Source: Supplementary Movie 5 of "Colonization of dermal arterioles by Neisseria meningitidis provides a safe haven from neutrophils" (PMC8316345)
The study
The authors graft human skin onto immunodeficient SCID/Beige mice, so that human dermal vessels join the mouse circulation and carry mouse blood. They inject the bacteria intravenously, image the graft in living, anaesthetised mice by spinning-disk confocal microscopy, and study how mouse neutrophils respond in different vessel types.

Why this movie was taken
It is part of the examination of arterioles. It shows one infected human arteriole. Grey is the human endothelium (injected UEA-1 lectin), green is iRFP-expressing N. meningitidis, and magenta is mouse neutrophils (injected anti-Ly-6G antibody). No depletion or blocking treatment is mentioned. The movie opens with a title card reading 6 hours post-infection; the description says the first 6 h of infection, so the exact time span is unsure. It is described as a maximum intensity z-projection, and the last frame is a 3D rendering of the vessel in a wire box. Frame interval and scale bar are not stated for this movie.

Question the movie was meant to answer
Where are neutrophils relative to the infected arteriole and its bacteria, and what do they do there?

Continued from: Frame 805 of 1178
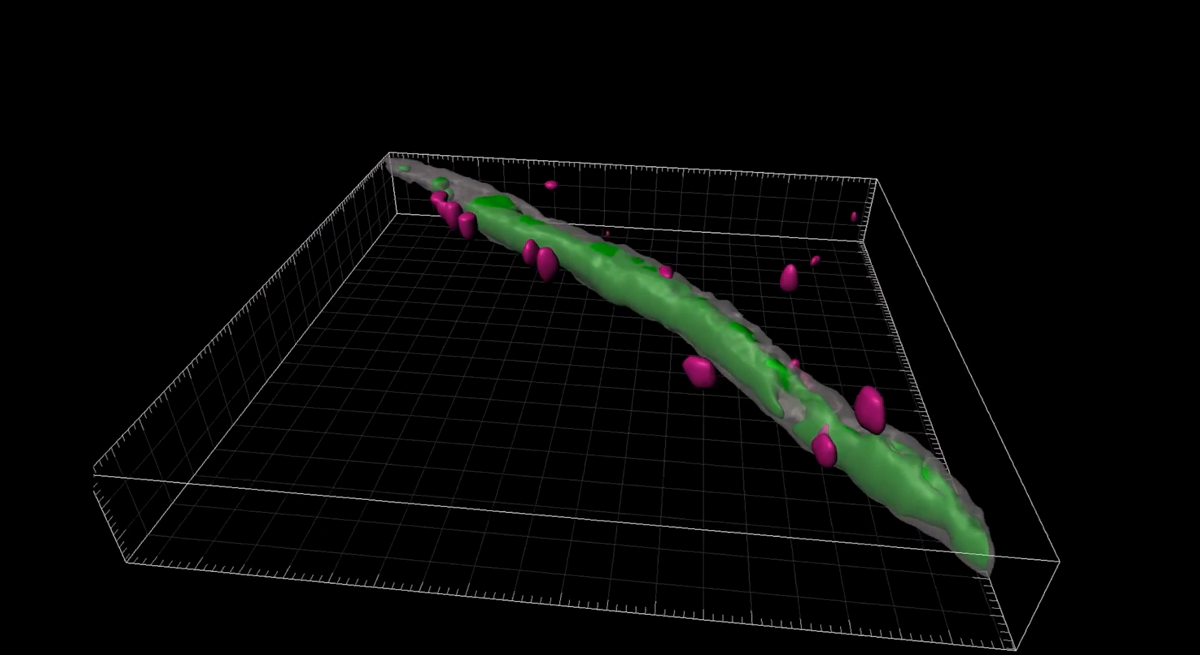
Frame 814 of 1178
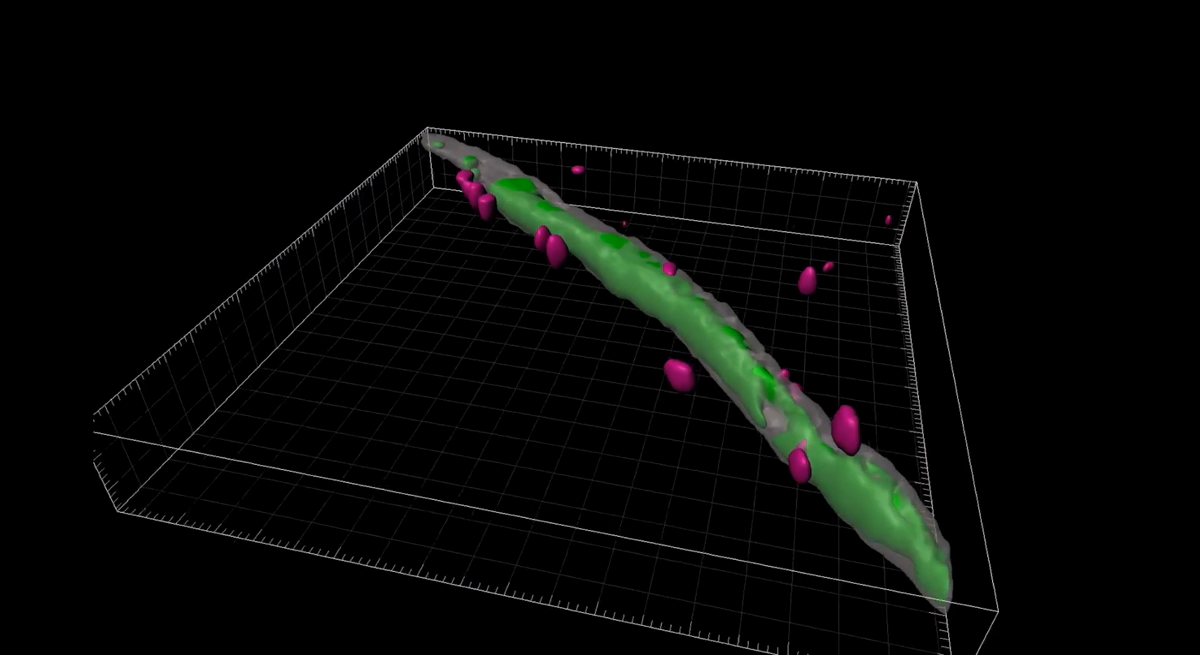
The infection itself does not change, since this is still the 6 h volume being turned, but the new angle tests which neutrophils really touch the arteriole. The cell below mid-vessel separates further from the UEA-1 wall, confirming that it sits free in the surrounding tissue. The neutrophil near the far end keeps its pale, veiled tip over the wall while its main body stays outside. That persistence makes a chance line-of-sight overlap less likely and fits a cell pressed into or partly spanning the wall, though blur could still merge the two surfaces.

Across the vessel, beside the bacterial break, small Ly-6G pieces straddle the wall's edge, partly veiled by UEA-1, so another neutrophil may be embedded there or lie behind it.

The sleeve has a limit: patches of meningococcal surface emerge unveiled through UEA-1. From the bare end to mid-vessel they lie at the top limit of the imaged volume, where the vessel is probably just cut off. Toward the break they lie some 10 to 20 µm deeper, where thin lectin labelling or thresholding is likelier. Neither establishes endothelial rupture or bacterial escape.

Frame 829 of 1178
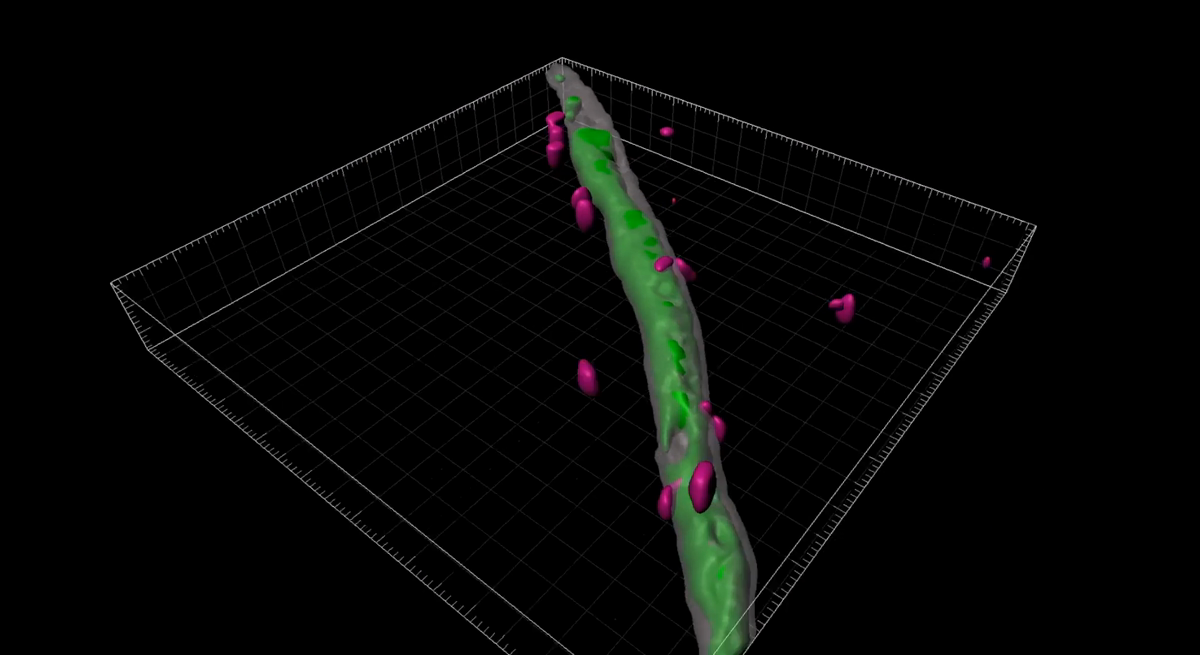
The infected arteriole is still the single 6 h volume, but turning it places more neutrophils outside the wall. Beside the bacterial break, the Ly-6G pieces that had been veiled by UEA-1 emerge along the outer edge, so they mostly lay behind the vessel, and my suggestion of an embedded neutrophil there loses support. At mid-vessel, another Ly-6G body comes into view from behind, beside the outer edge of the wall. The small cap stays unveiled, but it lies at the upper limit of the imaged volume, so that does not show which side of the wall it is on. The two could be separate cells or fragments of one cell reaching round the arteriole.

The large neutrophil near the far end now passes in front of the vessel without being veiled, as expected for a cell lying over it. Its neighbour keeps the pale tip over the wall, leaving it the strongest candidate for partial entry. The bacterial break still contains no visible neutrophil, so the arrangement favours perivascular gathering over feeding in the lumen.

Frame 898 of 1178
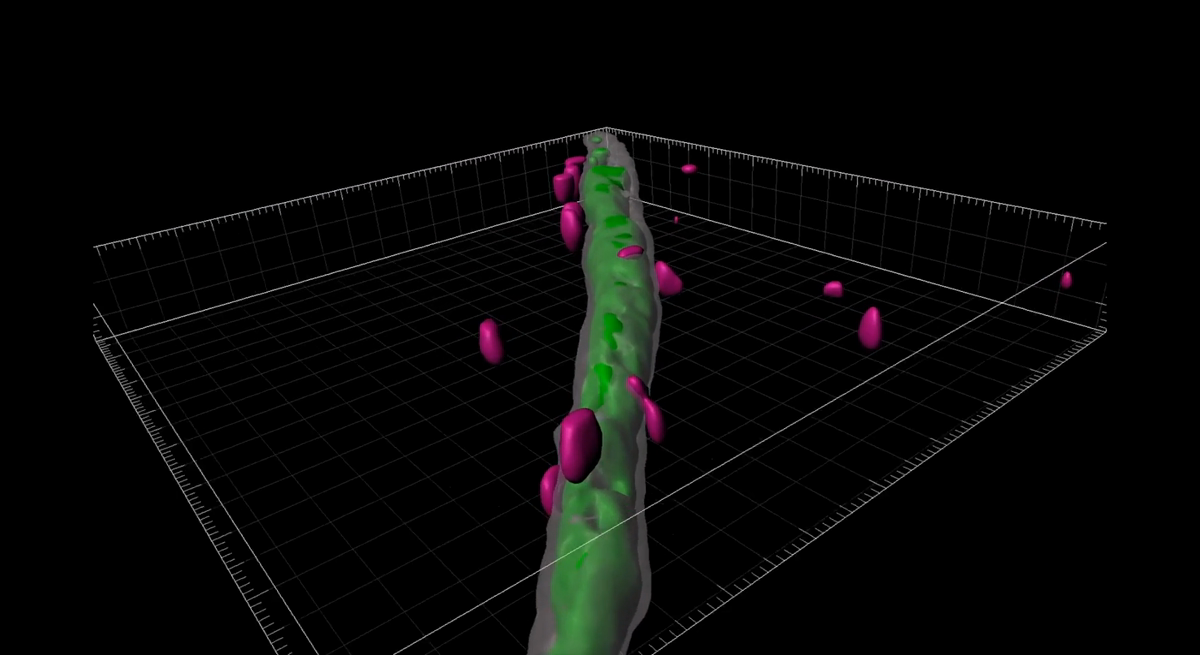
The 6 h infection is unchanged, but the lower view strengthens the case that most neutrophils surround the arteriole from outside. At mid-vessel, the body beside the Ly-6G cap moves well clear of it, so these are more likely two cells, or one cell's unconnected fragments, than a single cell wrapped round the vessel. The cap itself sits where the imaged volume ends and cannot be assigned to either side of the wall. The large neutrophil remains unveiled as it shifts across the arteriole, which supports an outer position. It now hides the bacterial break, and it also screens the neighbour with the pale tip, so possible partial entry by that cell gets no further test.

Where the imaged volume cuts the vessel, the meningococcal surface reaches close to the UEA-1 wall around the section, which fits a packed lumen; its dark hollow is probably just the inside of the rendered surface. Farther into the dermis, one apparent Ly-6G body separates into two, possibly individual cells. Many bodies stretch along the depth axis, probably from optical blur, so their elongation is not evidence of crawling.

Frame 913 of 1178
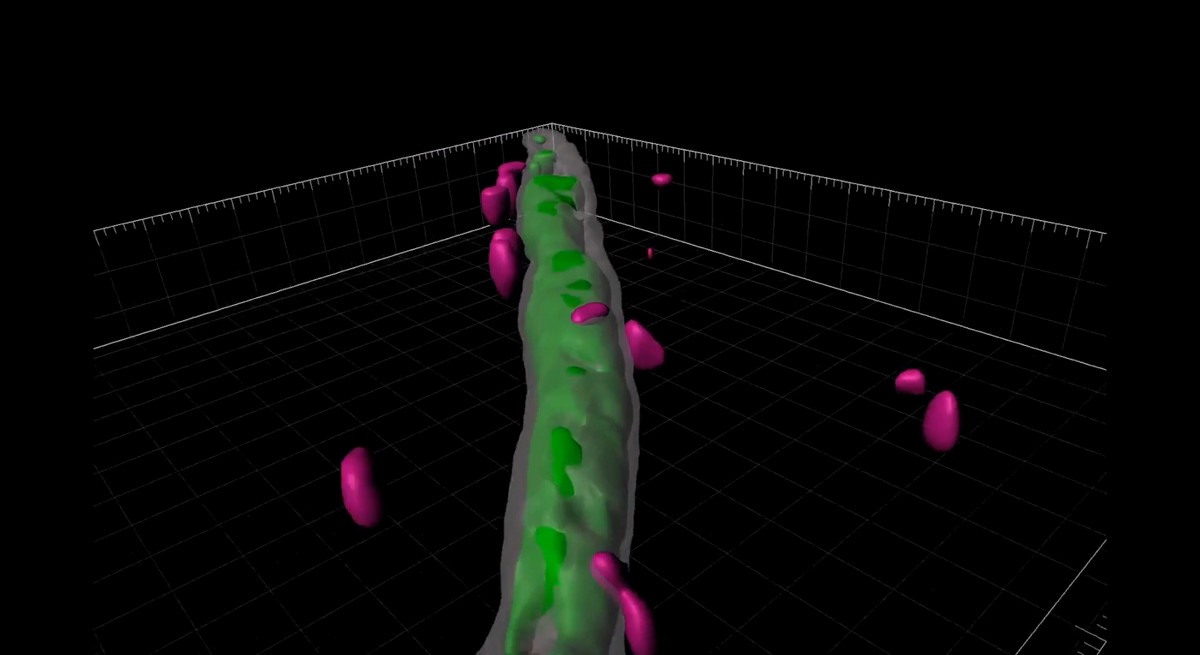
The infected arteriole is still one fixed 6 h volume, and moving closer along it shows a neutrophil that seems to lie against its outer wall. Opposite the large neutrophil, the Ly-6G pieces I described separately now look continuous: one rounded end lies unveiled over the UEA-1 surface, and a narrow waist leads to a longer part along its edge. This is probably one elongated neutrophil pressed against the outside, though two touching cells could be merged by the rendering. A waist can form as a neutrophil squeezes through a wall, but nothing here shows part of it in the lumen.

Unveiled meningococcal patches line up along the near face, mostly without a neutrophil over them. From mid-vessel to the bare end they are flat and lie at the top of the imaged volume, so clipping explains them better than wall injury or neutrophil exit. The deeper patches nearer the elongated neutrophil are not at that limit; axial blur or thin lectin labelling is likelier there. The cell with the pale tip leaves view, so its possible entry remains untested.

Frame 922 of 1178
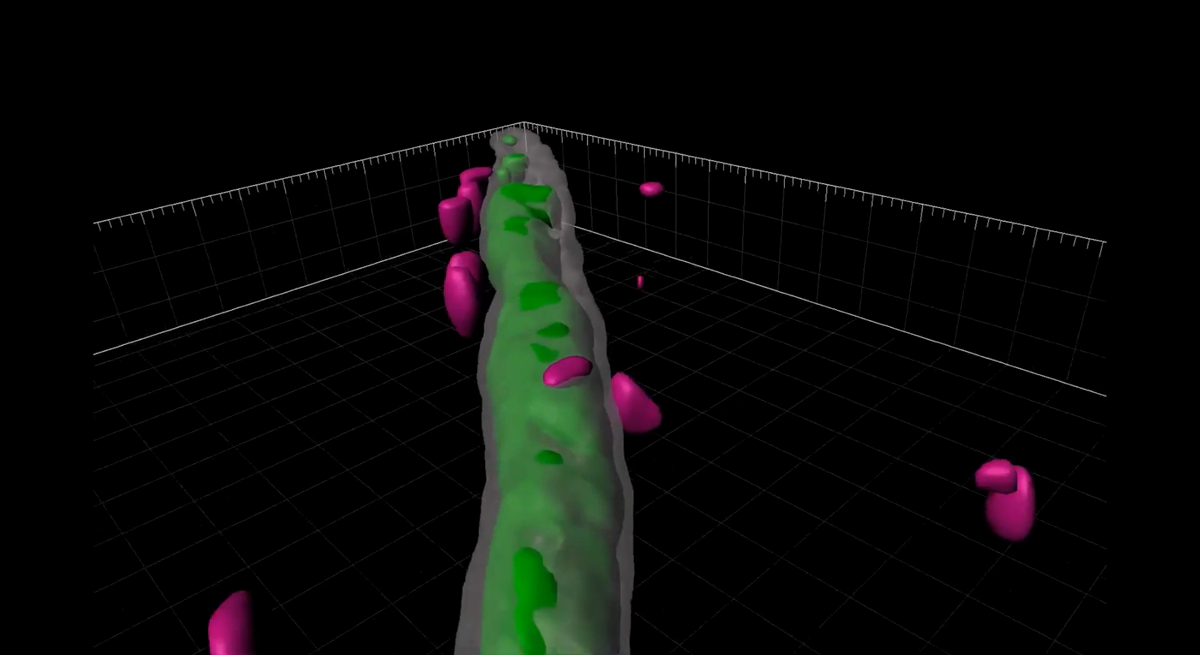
The 6 h infection is still a fixed volume, but this closer pass shows that the neutrophils sit at a range of distances from the arteriole. The cell on the side opposite the elongated neutrophil stands well off in the dermis, and the two overlapping bodies beside the mid-to-far segment show a narrow dark gap from the UEA-1 surface. Only the mid-vessel pair still appears to meet the wall: the neighbour abuts its edge, perhaps partly hidden behind it, and the small cap lies over it. The cap is at the top of the imaged volume, so its duller lower rim may simply be the side of a cut-off cell and is not evidence of entry.

This spread suits perivascular recruitment, probably guided by signals reaching beyond the endothelium, with direct contact limited to a few cells. The two dermal bodies farther away overlap only because the viewpoint shifts, so they are not seen to interact. Toward the distant end, the meningococcal column thins and breaks up within a continuing wall, so the plug does not fill the lumen there.

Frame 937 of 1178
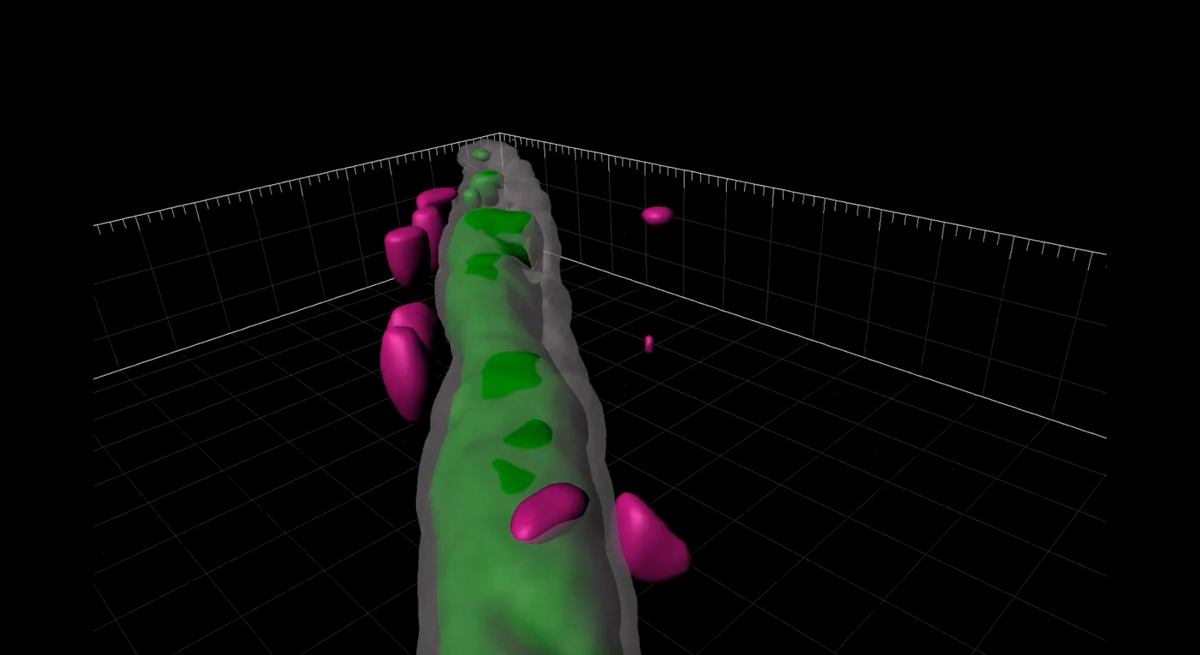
The 6 h infection is unchanged, but a closer pass along the arteriole shows that meningococci fill it unevenly. Beyond mid-vessel, the bacterial surface hugs one side, leaving a UEA-1-bounded strip without detectable bacteria on the other. No Ly-6G signal occupies that strip, so feeding there remains unsupported; it could be a residual blood channel, bacteria below threshold or an effect of viewing angle.

The flanking neutrophils opposite that strip resolve into a nearer overlapping pair, still separated from the wall, and a farther group, one of which reaches toward the vessel edge. The mid-vessel cap remains mostly unveiled.

The exposed bacterial patches beside it look flat, and both they and the cap lie at the top limit of the imaged box. The recording therefore stops at the top of the vessel here. Part of the cap's cell is probably missing from view, which leaves its true shape, its contact with the wall and its side of the wall undetermined.

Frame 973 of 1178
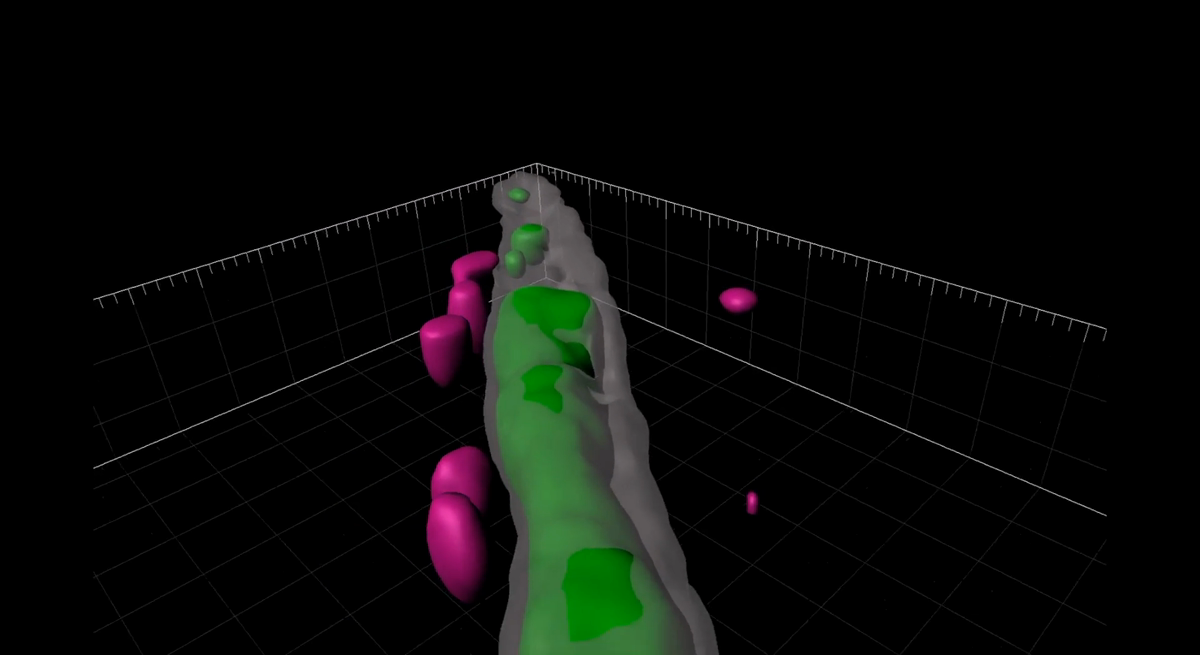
The infection is still the fixed 6 h volume, but the passing view makes the bacteria-free strip more convincing as real space within the arteriole. As the angle shifts, the strip stays between the meningococcal column and the UEA-1 wall, so my viewing-angle explanation weakens. Residual flow or bacteria below threshold remain possible. Beyond the column's ragged end, a few small, separate meningococcal aggregates lie within the wall; they could be young colonies, detached pieces or survivors of earlier clearance. No Ly-6G signal touches them or fills the strip, so feeding there is still unsupported.

Along this stretch, neutrophils gather mainly on the side where bacteria press against the wall, while the opposite side has only two small, distant Ly-6G bodies. Local endothelial signals might explain that, but a nearby unlabelled vessel or chance could too.

One flanking neutrophil has a flat top like the exposed bacterial patches, which strengthens clipping at the volume's upper face. The mid-vessel cap leaves view untested.

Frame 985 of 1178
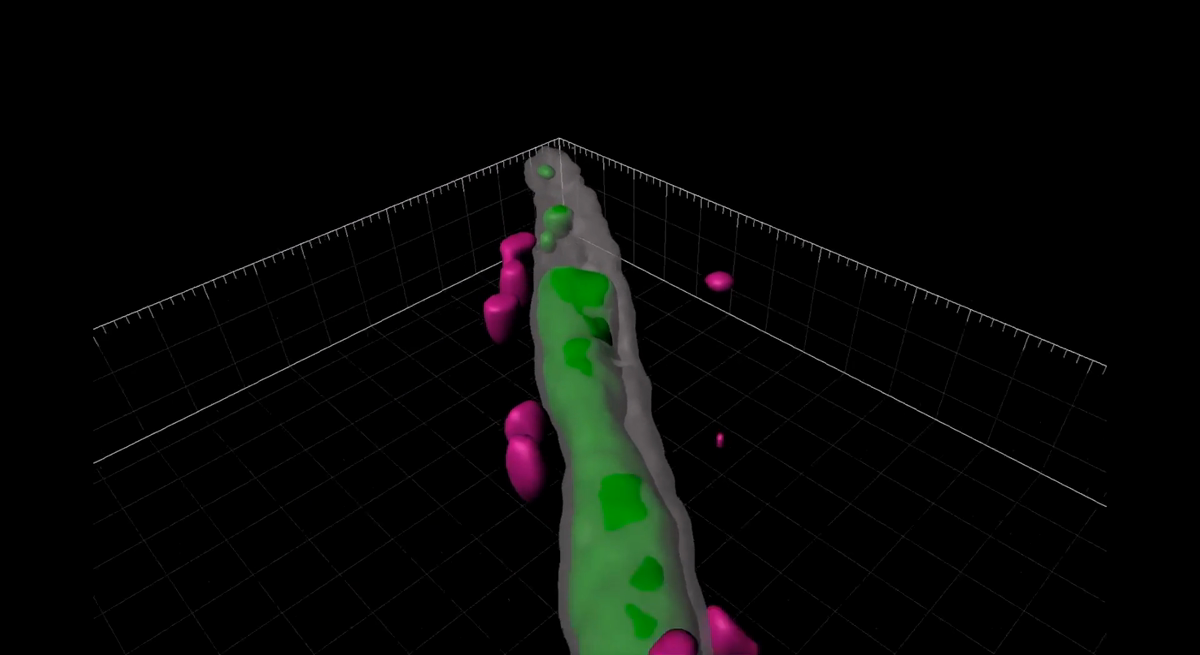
The infection is still the fixed 6 h volume, but pulling back places the bacteria-free strip in context and makes it look less like an open blood channel. The strip tapers toward mid-vessel, where the meningococcal column widens to nearly fill the UEA-1-bounded lumen. Blood would have to pass that packed stretch to keep the strip perfused, so a poorly flushed pocket now seems at least as likely as residual flow, although a narrow passage could be hidden beneath the column.

The mid-vessel cap and its neighbour re-enter view, with the neighbour on the same side of the arteriole as the strip but beside the packed segment. The one-sided neutrophil gathering I described is therefore local, and any signal from wall-pressed bacteria remains a guess. The overlapping pair on the opposite side stays outside the wall, and no Ly-6G signal enters the strip, so feeding in the lumen remains unsupported.

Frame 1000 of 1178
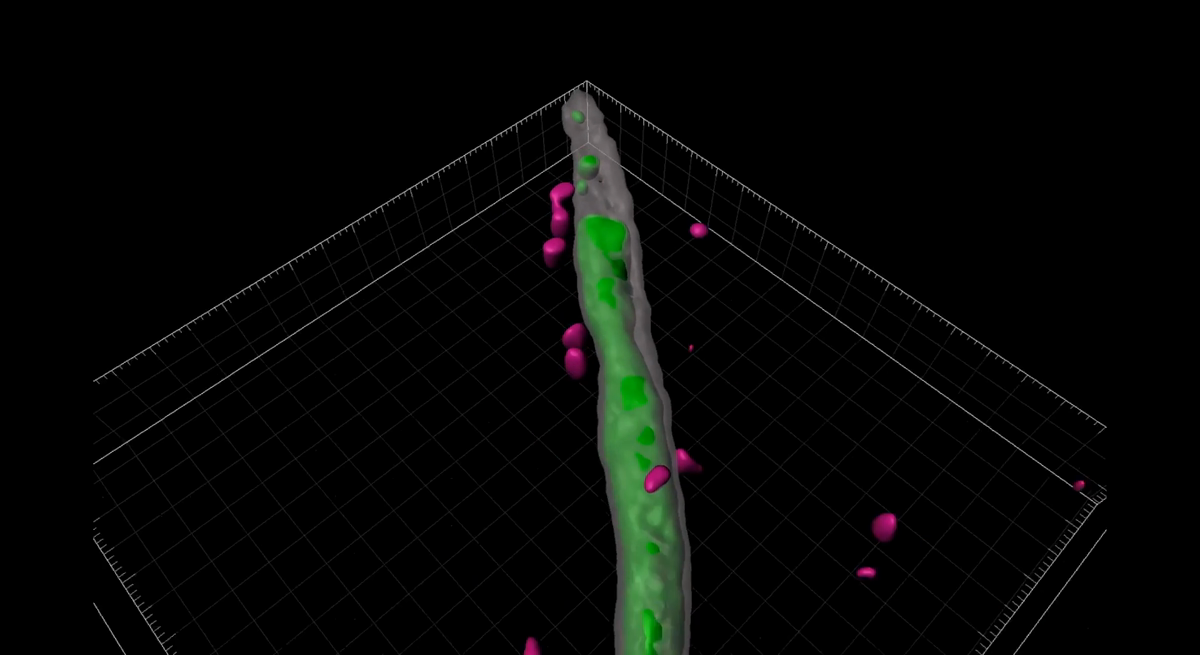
The infection is still the fixed 6 h volume, but the wider view shows why the mid-vessel neutrophil remains the least settled case. Its Ly-6G cap is now whole, an oval with a dark rim lying in the same row as the flat, exposed meningococcal patches. Both cap and patches sit at the top of the imaged volume, so a cell outside the wall, in it or just within the lumen would look equally unveiled. Its neighbour still projects outward from the vessel edge, so it is at least partly perivascular.

Beyond the cap, the bacterial surface becomes grooved and pitted instead of smooth. No Ly-6G signal fills these hollows, so uneven aggregate packing, trapped unlabelled blood cells or rendering of weak signal are likelier than visible feeding. Two Ly-6G bodies farther out in the dermis show that neutrophils are not confined to the wall, though they may not all be responding to this arteriole.

